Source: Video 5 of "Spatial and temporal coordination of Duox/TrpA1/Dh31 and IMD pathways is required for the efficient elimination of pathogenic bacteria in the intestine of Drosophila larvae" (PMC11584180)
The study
The authors feed third-instar (L3) Drosophila melanogaster larvae food mixed with fluorescent bacteria, then film the intact, translucent larvae to follow the bacteria in the gut, and test which host genes matter for what happens to them.

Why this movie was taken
It is part of the tests of bacterial dose. One control larva (the paper's control is the Canton S strain) was fed for 1 h with yeast containing GFP-producing Bacillus thuringiensis (a strain without Cry toxins) at 1×10^10 bacteria per ml, instead of the 4×10^10 per ml used in the standard experiments. It was then moved to a glass slide in a wet chamber without food and filmed. The fluorescence, shown in greyscale, reports the bacteria; the larval body is also visible. Single panel, macroscope view; the head and tail ends are not labelled. One image every 5 min, stated total about 10 h; no clock is printed, and many file frames are repeats. Scale bar 500 µm.

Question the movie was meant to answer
After a meal with this dose, where is the bacterial fluorescence in the larva over time, and what happens to it and to the larva?

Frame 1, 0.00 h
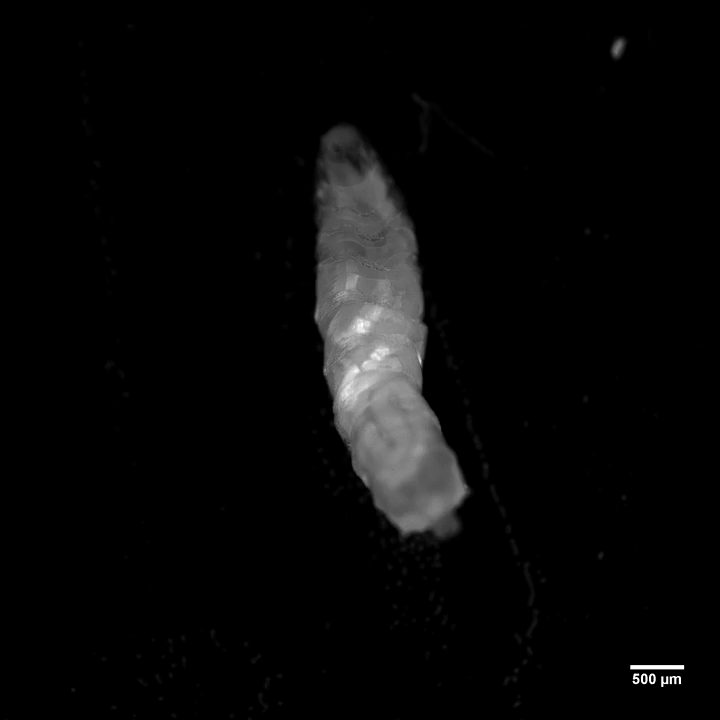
A third-instar larva moves food along a long, coiled gut: foregut, proventriculus, midgut (anterior region, acidic middle region, posterior region), then hindgut and anus. The proventriculus helps form the peritrophic matrix, a sleeve that keeps swallowed microbes off the epithelium. Visceral muscle drives transit, while acid, digestive enzymes, reactive oxygen species and antimicrobial peptides can damage bacteria, as known from other work. After this reduced meal of *B. thuringiensis*, without further food, the bacteria could be expelled, held in one gut region, killed, or could multiply and harm the larva. GFP tracks them but is not a direct count of live cells, since brightness also depends on GFP stability, pH and depth.

At the start, the larva already carries a bacterial load: the strongest signal forms separate patches in the middle of the trunk, probably gut lumen showing through the body wall. The narrower end is probably the head and the blunt one the tail, but because the midgut coils, trunk position alone cannot assign the patches to a gut region. The dimmer, body-wide glow probably includes cuticle and fat-body autofluorescence and scattered light, so it is not evidence of bacteria in the hemolymph. The body is bent, with clear segmental folds; one frame cannot establish whether it is moving.

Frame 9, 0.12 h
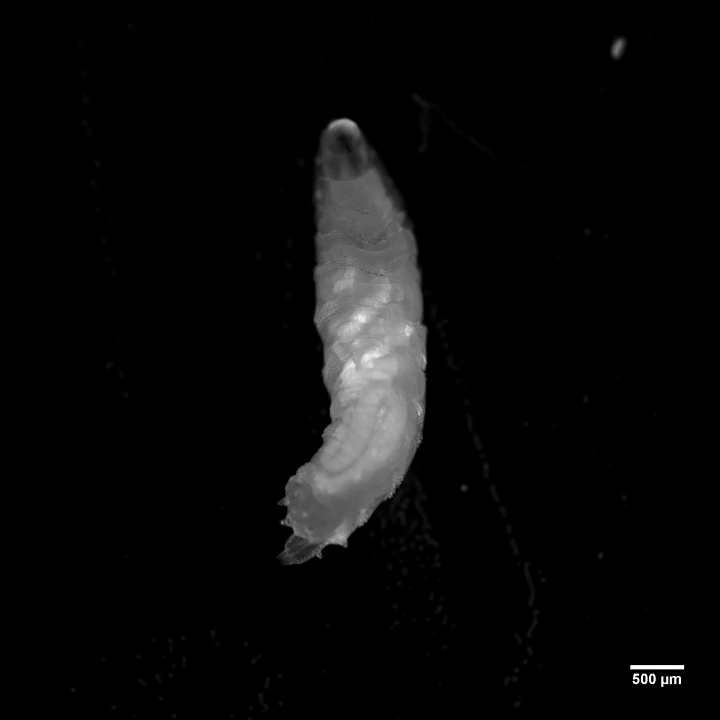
The larva is alive and using its body-wall muscles: within a few minutes the rear third has swung to the opposite side, while the front half has barely shifted. Unequal contraction of the muscles on the two flanks probably produced the bend, and five-minute sampling hides the individual waves. The turn brings the blunt end into view with fleshy cones and a protruding process, probably the terminal sensory papillae and posterior spiracles, which supports the earlier reading of this end as the tail.

The brightest GFP patches remain in the middle trunk, slightly rearranged and joined by a small spot on one flank. Rolling of the body and shifting of gut loops behind the wall can explain this, so it is not evidence of bacterial growth or escape. Behind them, paler curved loops, probably gut, show more clearly, likely because of the new posture and focus. The larva has expelled no obvious bright mass, so most visible bacterial signal appears still inside.

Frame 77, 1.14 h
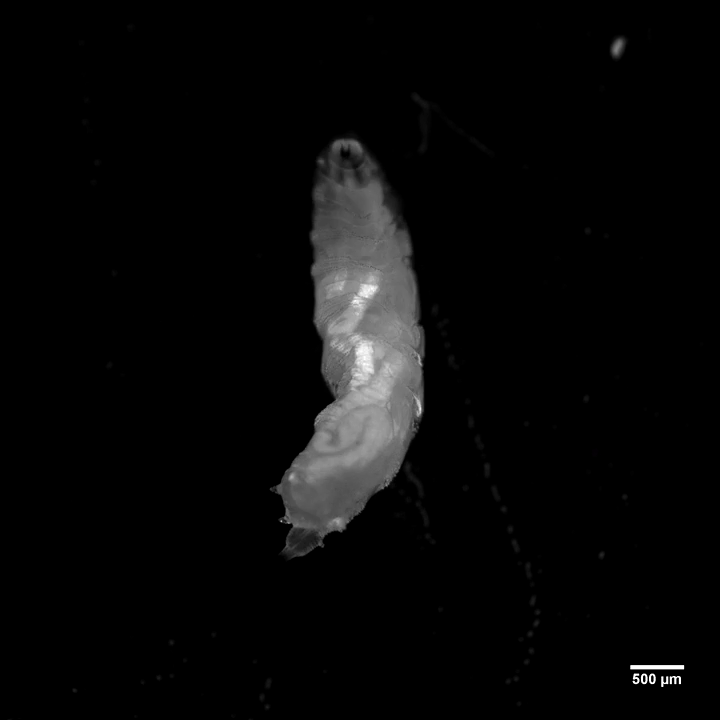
The gut is still moving its contents, but the larva is keeping most of the bacteria in the middle trunk. The scattered GFP patches soon resolve into tube-shaped stretches, probably loops of midgut lumen. The anterior stretch keeps its oblique course, while the one behind it grows from a small spot into a longer, brighter bar. Contracting visceral muscle probably packs bacteria into this segment, although a loop moving closer to the cuticle would look similar, and some multiplication cannot be excluded.

Behind it, the posterior coil stays pale, with no bright front of bacteria entering it. Its long hairpin holds its shape for about half an hour, then shortens and curls tightly, probably through gut-muscle contraction plus pressure from the body wall as the larva draws in its head end slightly. The pale content may be food autofluorescence or dilute GFP.

A faint spot appears beside a tail papilla by about 0.24 h, and by 1.14 h it stands out roughly 1.5 times more strongly. It could be a trace of bacteria already reaching the anus, or a cuticular highlight. The larva barely travels and expels no visible bright mass, so retention fits better than rapid clearance so far, though an hour is too short to call it a block.

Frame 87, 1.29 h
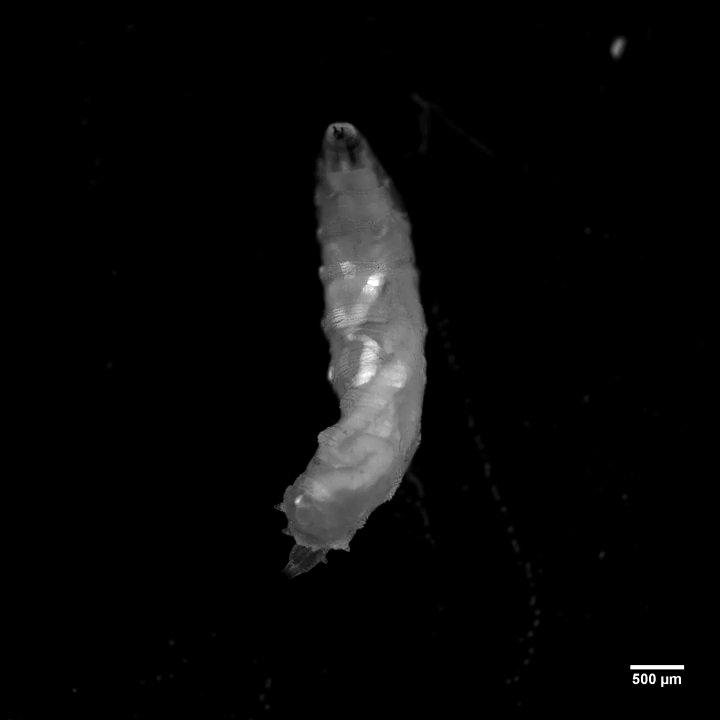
The larva is alternately contracting and stretching its body wall, and this reshapes the gut without moving the main bacterial load along it. It first tucks its head in, then extends forward and slims, showing the pair of dark mouth hooks that confirm the narrow end as the head. As the trunk lengthens, the tightly curled posterior coil partly opens, which supports body-wall pressure as a cause of the earlier curling.

The GFP-bearing bacteria stay in the same two middle-trunk loops: the anterior one keeps its oblique course, while the next bends from a straight bar into a crescent. A rounded, paler loop beside it becomes clearer, perhaps by receiving some bacteria but as likely by moving toward the cuticle.

The small tail spot goes on brightening and now stands out nearly three times as strongly as when it first appeared. This steady gain through changes of posture fits GFP-bearing content collecting at the hindgut or anus better than a fixed cuticular highlight, although a change of angle may sharpen it too. If so, a little of the meal has already crossed the whole gut. No bright mass leaves the larva, so most of the load is still retained.

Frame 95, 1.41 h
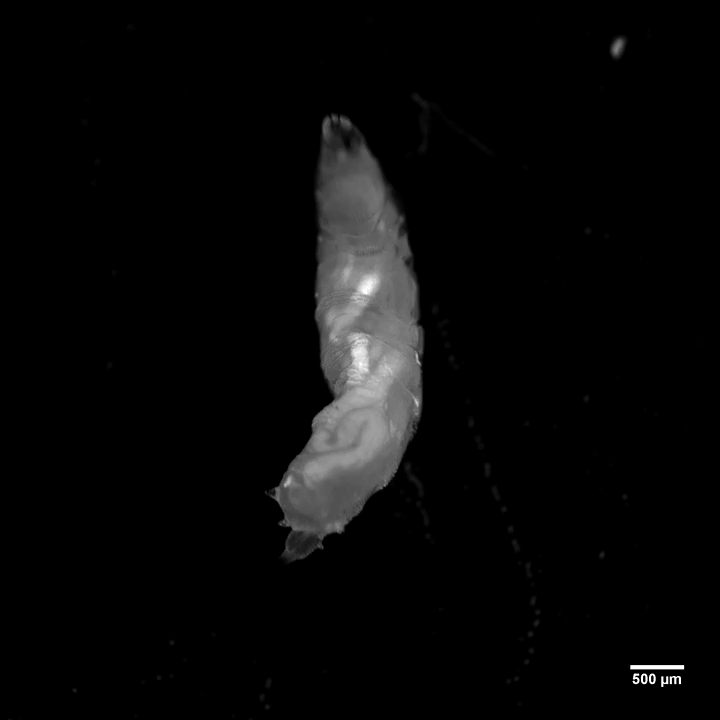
The larva is twisting its trunk and reaching forward, while most of the bacteria stay in the same two gut loops. The head first draws in slightly, then reaches out by nearly 300 µm with the mouth hooks at its tip, and the tail is pulled up by about 50 µm. Oblique folds across the middle trunk suggest that the body-wall muscles are contracting unevenly and rolling the segments against each other.

The gut loops follow this twist: the crescent of GFP-bearing bacteria straightens back into a bar, and the posterior coil closes again into a tight hook. The rounded loop beside the bar narrows and fades within ten minutes, so its earlier prominence was probably a change in depth or posture rather than an influx of bacteria.

The small spot near the tail keeps its place beside the same papilla. It dims a little as the tail turns, but it is still larger than at 1 h, so it is probably a small amount of bacterial content held at the closed anus; staying in one place does not argue against that. The coil remains uniformly pale, with no bright front entering it, so retention of the main load still fits best.

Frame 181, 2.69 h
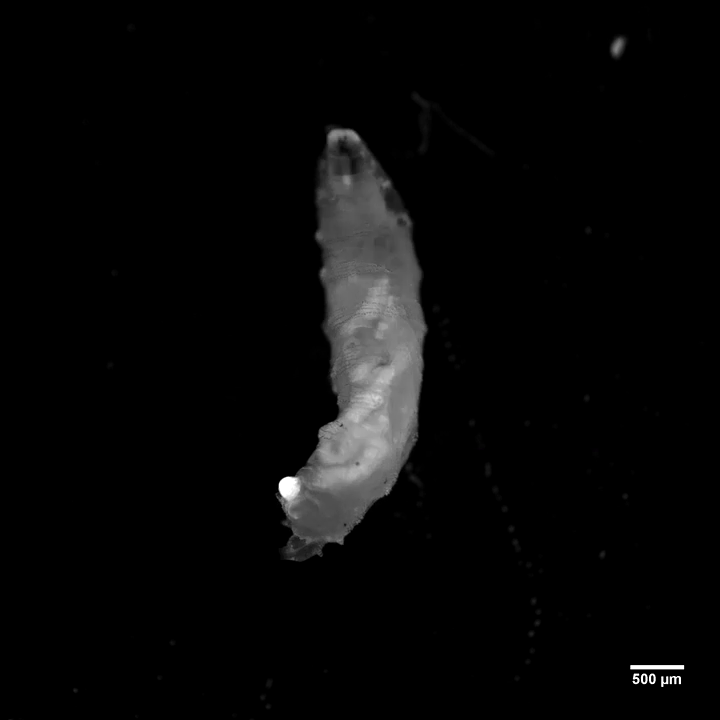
The larva is now emptying its gut: GFP-bright material leaves at the tail, probably through the anus, while part of the remaining load moves backward inside. The tail spot swells and reaches the camera's limit by 1.80 h, when both trunk loops are still bright, so material gathers at the anus before the trunk fades. It bulges out at 2.31 h, is a drop about 130 µm across by 2.37 h and about 200 µm by 2.69 h. A lumpy extension beside it at 2.49 h vanishes as the tail relaxes, so it was probably folded skin lit by the drop.

In the trunk, the anterior loop dims from about 2.2 h. The bar behind it gives way after 2.25 h to the next oblique loop, which is brightest at about 2.4-2.5 h, just ahead of the posterior coil. Visceral muscle probably pushed bacteria from one loop into the next, perhaps aided by body-wall pressure. By 2.69 h the trunk signal above the body glow is down by only about a fifth, and the coil is slightly brighter.

No bright plug was caught crossing the coil, so the first of the drop may have come from bacteria already in the hindgut. Killing or acid dimming of GFP could add to the trunk loss. Fine dark points also become distinct on the rear trunk by about 1.8 h; they could be debris or melanised cuticle. The larva still shifts its head and tail, so it is alive.

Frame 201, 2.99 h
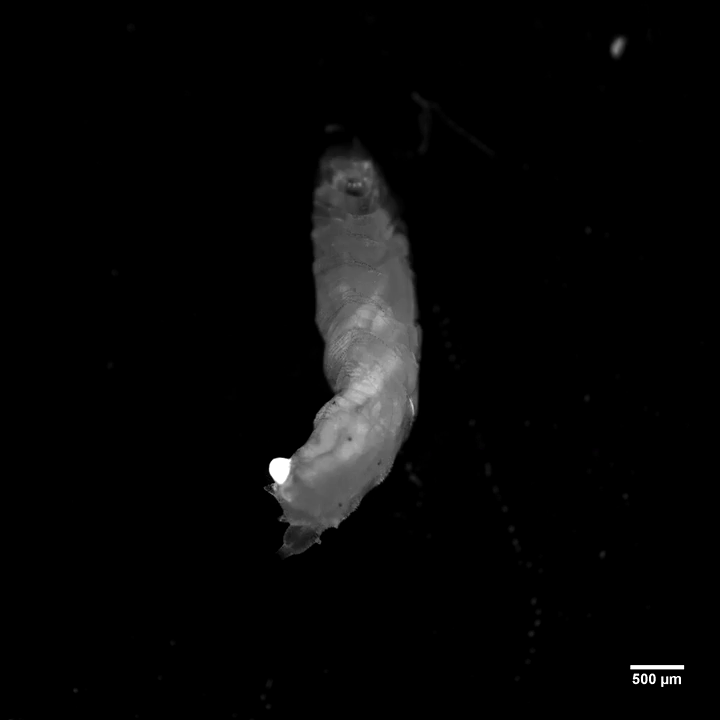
The larva has slowed its emptying: the expelled mass stays attached near the anus and grows only a little, and no second bright bolus appears in the gut. The GFP-bright drop swings with the tail, changes from rounded to teardrop-shaped and widens from about 200 to 215 µm, so a small further extrusion is likely, although turning of the drop could contribute to its shape. Surface adhesion or a sleeve of peritrophic matrix probably holds it there. Its persistent GFP does not prove that the bacteria inside are alive.

The trunk loops are pale, and the oblique loop just ahead of the coil, though still the brightest of them, fades slowly. That fits bacteria continuing to leave the trunk, though a dim residue could hide in the food autofluorescence. The larva is still active, drawing in its head, reaching out, then withdrawing again. The posterior coil opens when the body shortens and curls when it lengthens, the reverse of the earlier pattern, so simple compression by shortening no longer explains its shape; twisting, rolling and gut-muscle contraction probably contribute.

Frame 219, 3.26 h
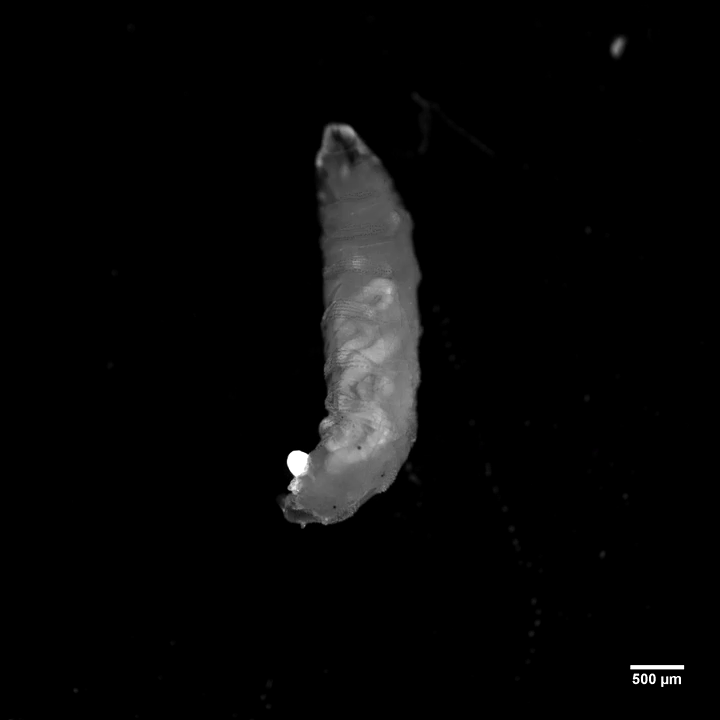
The larva is untwisting its trunk and has pulled its tail in, but it expels no further visible bacterial mass. The oblique folds of the middle trunk give way to nearly transverse rows of fine points, probably ventral denticle belts, so the body-wall muscles have probably relaxed the twist and turned this part of the belly toward the camera. The head reaches out, withdraws and reaches out again, and by 3.26 h the tail has drawn forward by roughly 250 µm, folding the spiracle-bearing end.

The GFP-bright drop holds at about 215 µm, so extrusion has paused. Its place ahead of the spiracles fits the ventral anus. The lumpy, dimmer material beside it resembles the one seen in the tail contraction at 2.49 h and may be anal-pad tissue lit by the drop, or a smear of feces.

The untwisting reveals several pale gut loops along the trunk, more probably through changed depth than refilling, since the overall trunk signal is still falling. They may hold residual bacteria or autofluorescent food, but none approaches the drop's brightness.

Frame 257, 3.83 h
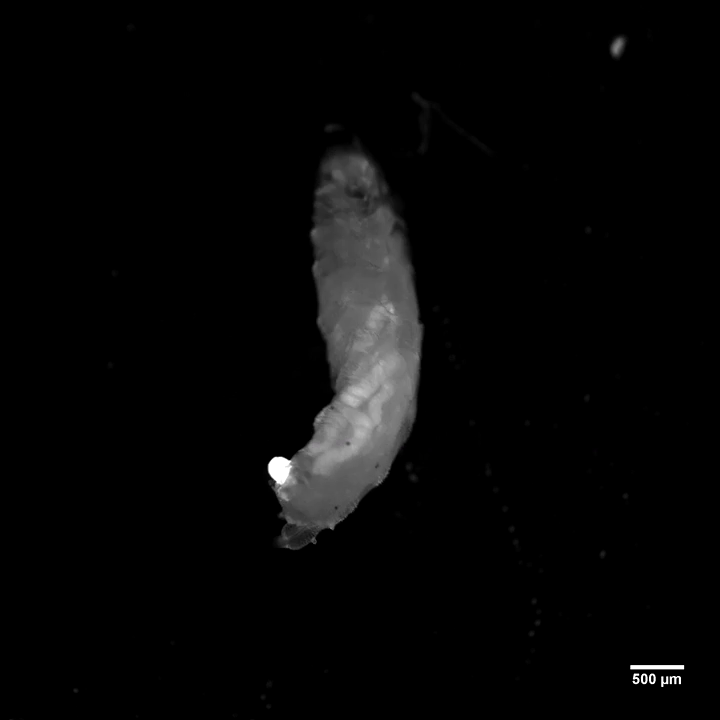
The larva keeps working its body wall and gut, and a little more material probably leaves it. The tail stretches out again within minutes, re-exposing the spiracle-bearing end, and the GFP-bright drop widens from about 215 µm to 235 µm by about 3.4 h. The tail contraction at 3.26 h may have squeezed this out of the anus. The drop then stays near 225-235 µm, fixed to the same puckered spot. The head draws in by about 200 µm, reaches out briefly around 3.6 h and retracts again, so the animal is still alive but barely travels.

The lumpy tissue beside the drop flattens as the tail lengthens, which favours folded anal-pad tissue over a fecal smear.

In the trunk, the denticle belts tilt again and the pale gut loops realign into oblique, lengthwise stretches, probably through renewed twisting plus visceral-muscle contraction. No loop brightens lastingly and no bright content is seen between coil and anus, so there is no sign of bacterial regrowth or a second large bolus, though a dim residue remains possible. A glint on one flank at 3.64 h is gone by the next frame, so it is not evidence of leakage.

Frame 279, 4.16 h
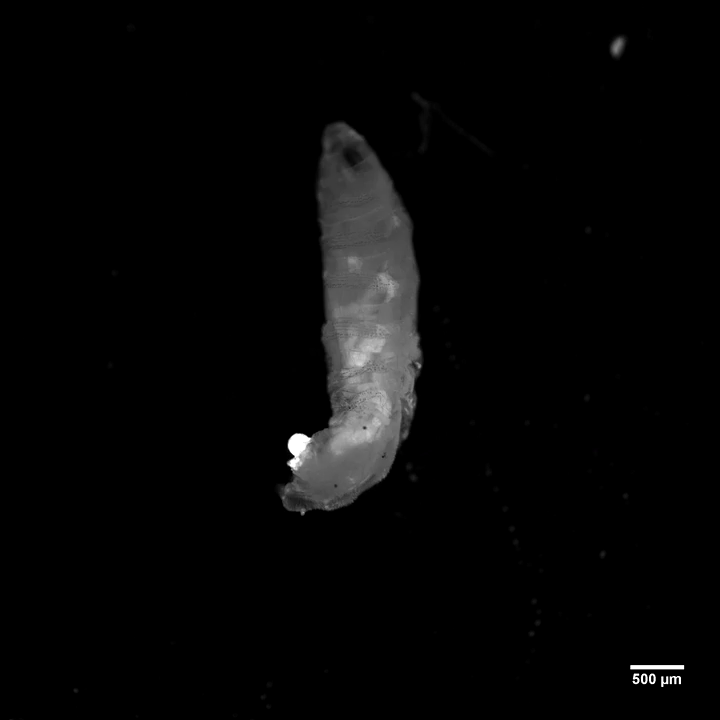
The larva is still cycling its body-wall muscles, and its latest contraction brings up a bright patch beside the anus without adding visibly to the expelled drop. The head reaches out at 4.06 h, withdraws, then extends again by 4.16 h as the tail pulls forward by roughly 300 µm. The middle trunk untwists, its denticle belts becoming nearly transverse, and the flank cuticle behind them crumples.

The GFP-bright drop stays about 215-230 µm across until this contraction partly hides it. In the last step the lumpy patch beside it brightens sharply. Similar patches appeared during the tail contractions at 2.49 and 3.26 h, which favours folded anal-pad tissue lit by the drop, although a smear or small second extrusion cannot be excluded from one image.

Farther forward, the pale gut stretches break into separate patches from 4.06 h, probably as untwisting brings different loops near the cuticle. They remain far dimmer than the drop, so regrowth is not indicated, though residual bacteria could contribute to them.

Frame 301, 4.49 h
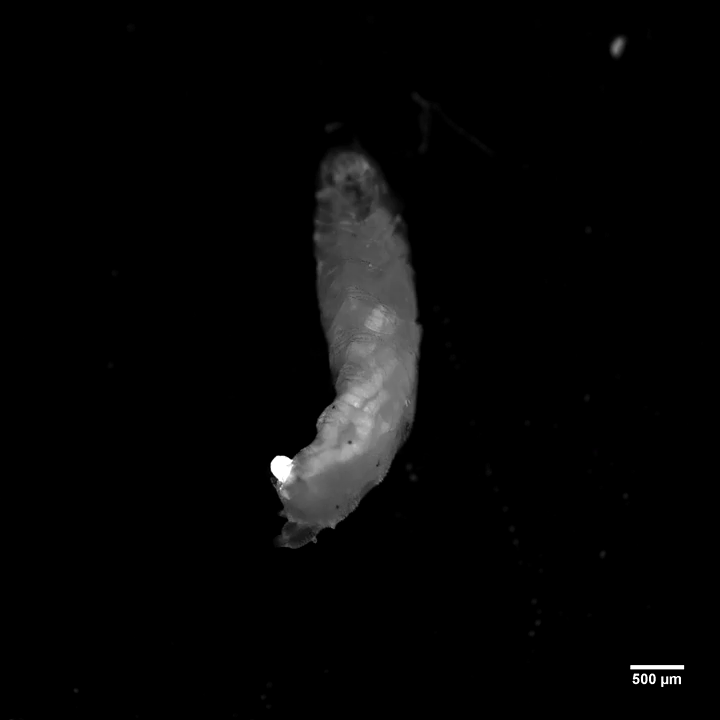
The larva keeps alternating contraction and stretch of its body wall, and this shows that the bright patch beside the anus is probably a fold. The patch is bright while the tail is drawn in, fades as the tail stretches at 4.33 h, returns with the next contraction at 4.39 h and shrinks again by 4.43 h. Fresh feces would not come and go like this, so puckered anal-pad tissue lit by the drop explains it best. The drop itself stays near 215-220 µm across and attached, becoming more teardrop-shaped as the tail extends.

The head reaches out at 4.33 h, then by 4.49 h withdraws about 300 µm or more, buckling the anterior segments, while the trunk twists and tilts its denticle belts. The pale gut patches then realign into oblique stretches and the hooked posterior coil opens, probably through twisting plus visceral-muscle contraction. None brightens toward the drop's level, so neither rapid regrowth nor a second bolus is evident.

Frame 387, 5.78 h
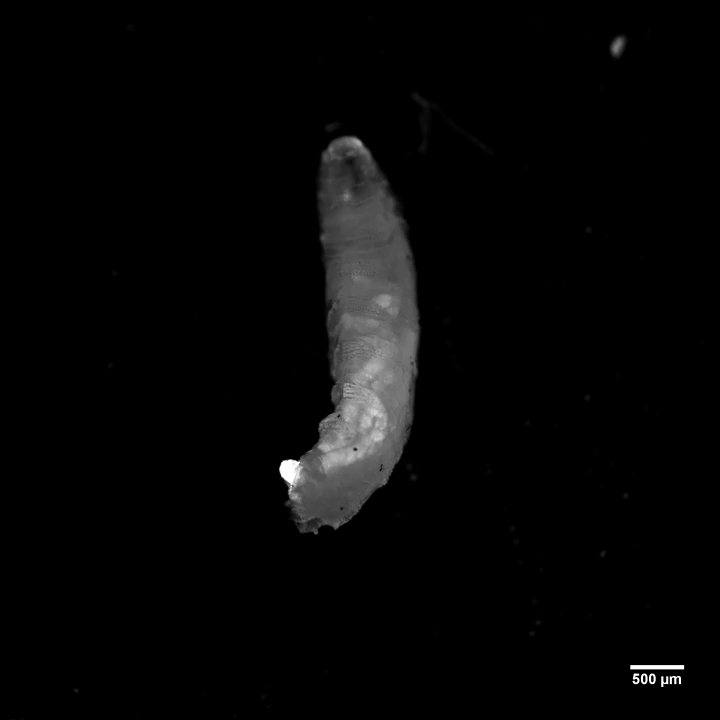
The larva stays alive and active and passes no second bolus, but its remaining gut signal is shifting toward the rear, about three hours after defecation. The head reaches out at 4.70 h, withdraws, extends again at 5.34 h and then draws back partway, while the body barely travels. The tail pulls in at about 5 h, 5.34 h and 5.6 h, and the patch beside the anus brightens with it, again matching folded anal-pad tissue.

The GFP-bright drop remains attached but shrinks from about 220 to 195 µm, and its edge becomes flatter. Drying could do this, as could skin folding over it. The trunk outline is also about 13% smaller than in the first hour, narrower as well as shorter, so the larva itself is probably losing water.

The pale patch in the middle trunk fades at 5.13 h and returns, through changing depth or posture, but across the interval the trunk signal declines by about a quarter. The posterior coil ends as a beaded, C-shaped loop that stands out more against the body than in the first hours. Residual bacteria may be gathering there; contents concentrated by water loss, or slow growth, could also contribute.

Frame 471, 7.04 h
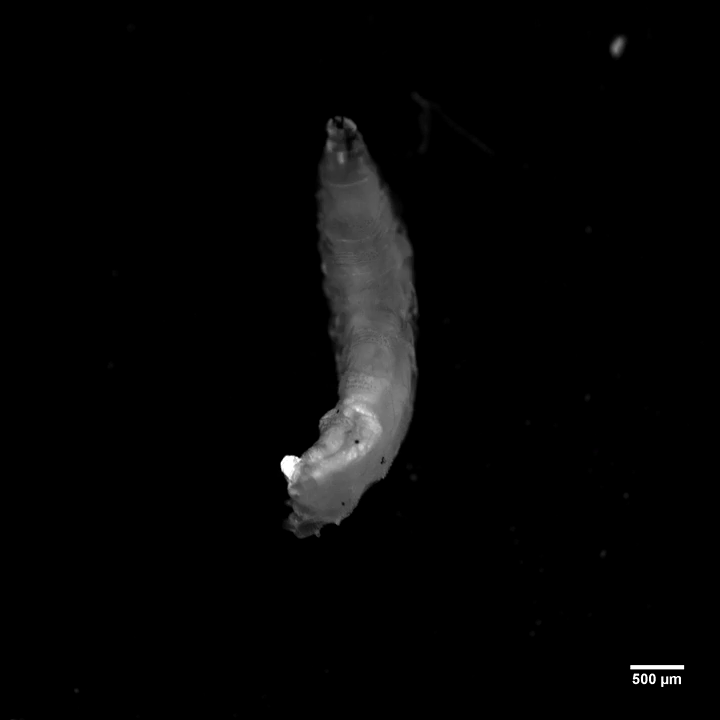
The larva remains alive and active, and its gut shows neither a bright new bolus nor a second expulsion. The tail draws in and relaxes repeatedly between 5.99 and 6.35 h, then stretches out by 6.41 h as the head withdraws. The head reaches out again from 6.83 h, exposing the mouth hooks by 7.04 h.

While the tail is drawn in, the pale middle-trunk loops brighten into a row of patches, but they fade within about 12 minutes of its release. That is too reversible for bacterial multiplication; shortening probably bunches the gut loops and presses them toward the cuticle. The patch beside the anus comes and goes with the same contractions, again fitting folded tissue.

By 7.04 h the middle-trunk patches have almost vanished as the body stretches, while the posterior coil forms a clear hairpin, brightest at its bend. Visceral muscle may have moved residual contents backward, but stretching could also have pulled the anterior loops deeper. The coil keeps the greater prominence it had by 5.78 h, so the rear midgut now carries most of what is visible inside. The GFP-bright drop stays attached but has shrunk to about 170 µm, with its edge partly under skin folds; drying is probable, though it has not been shown.

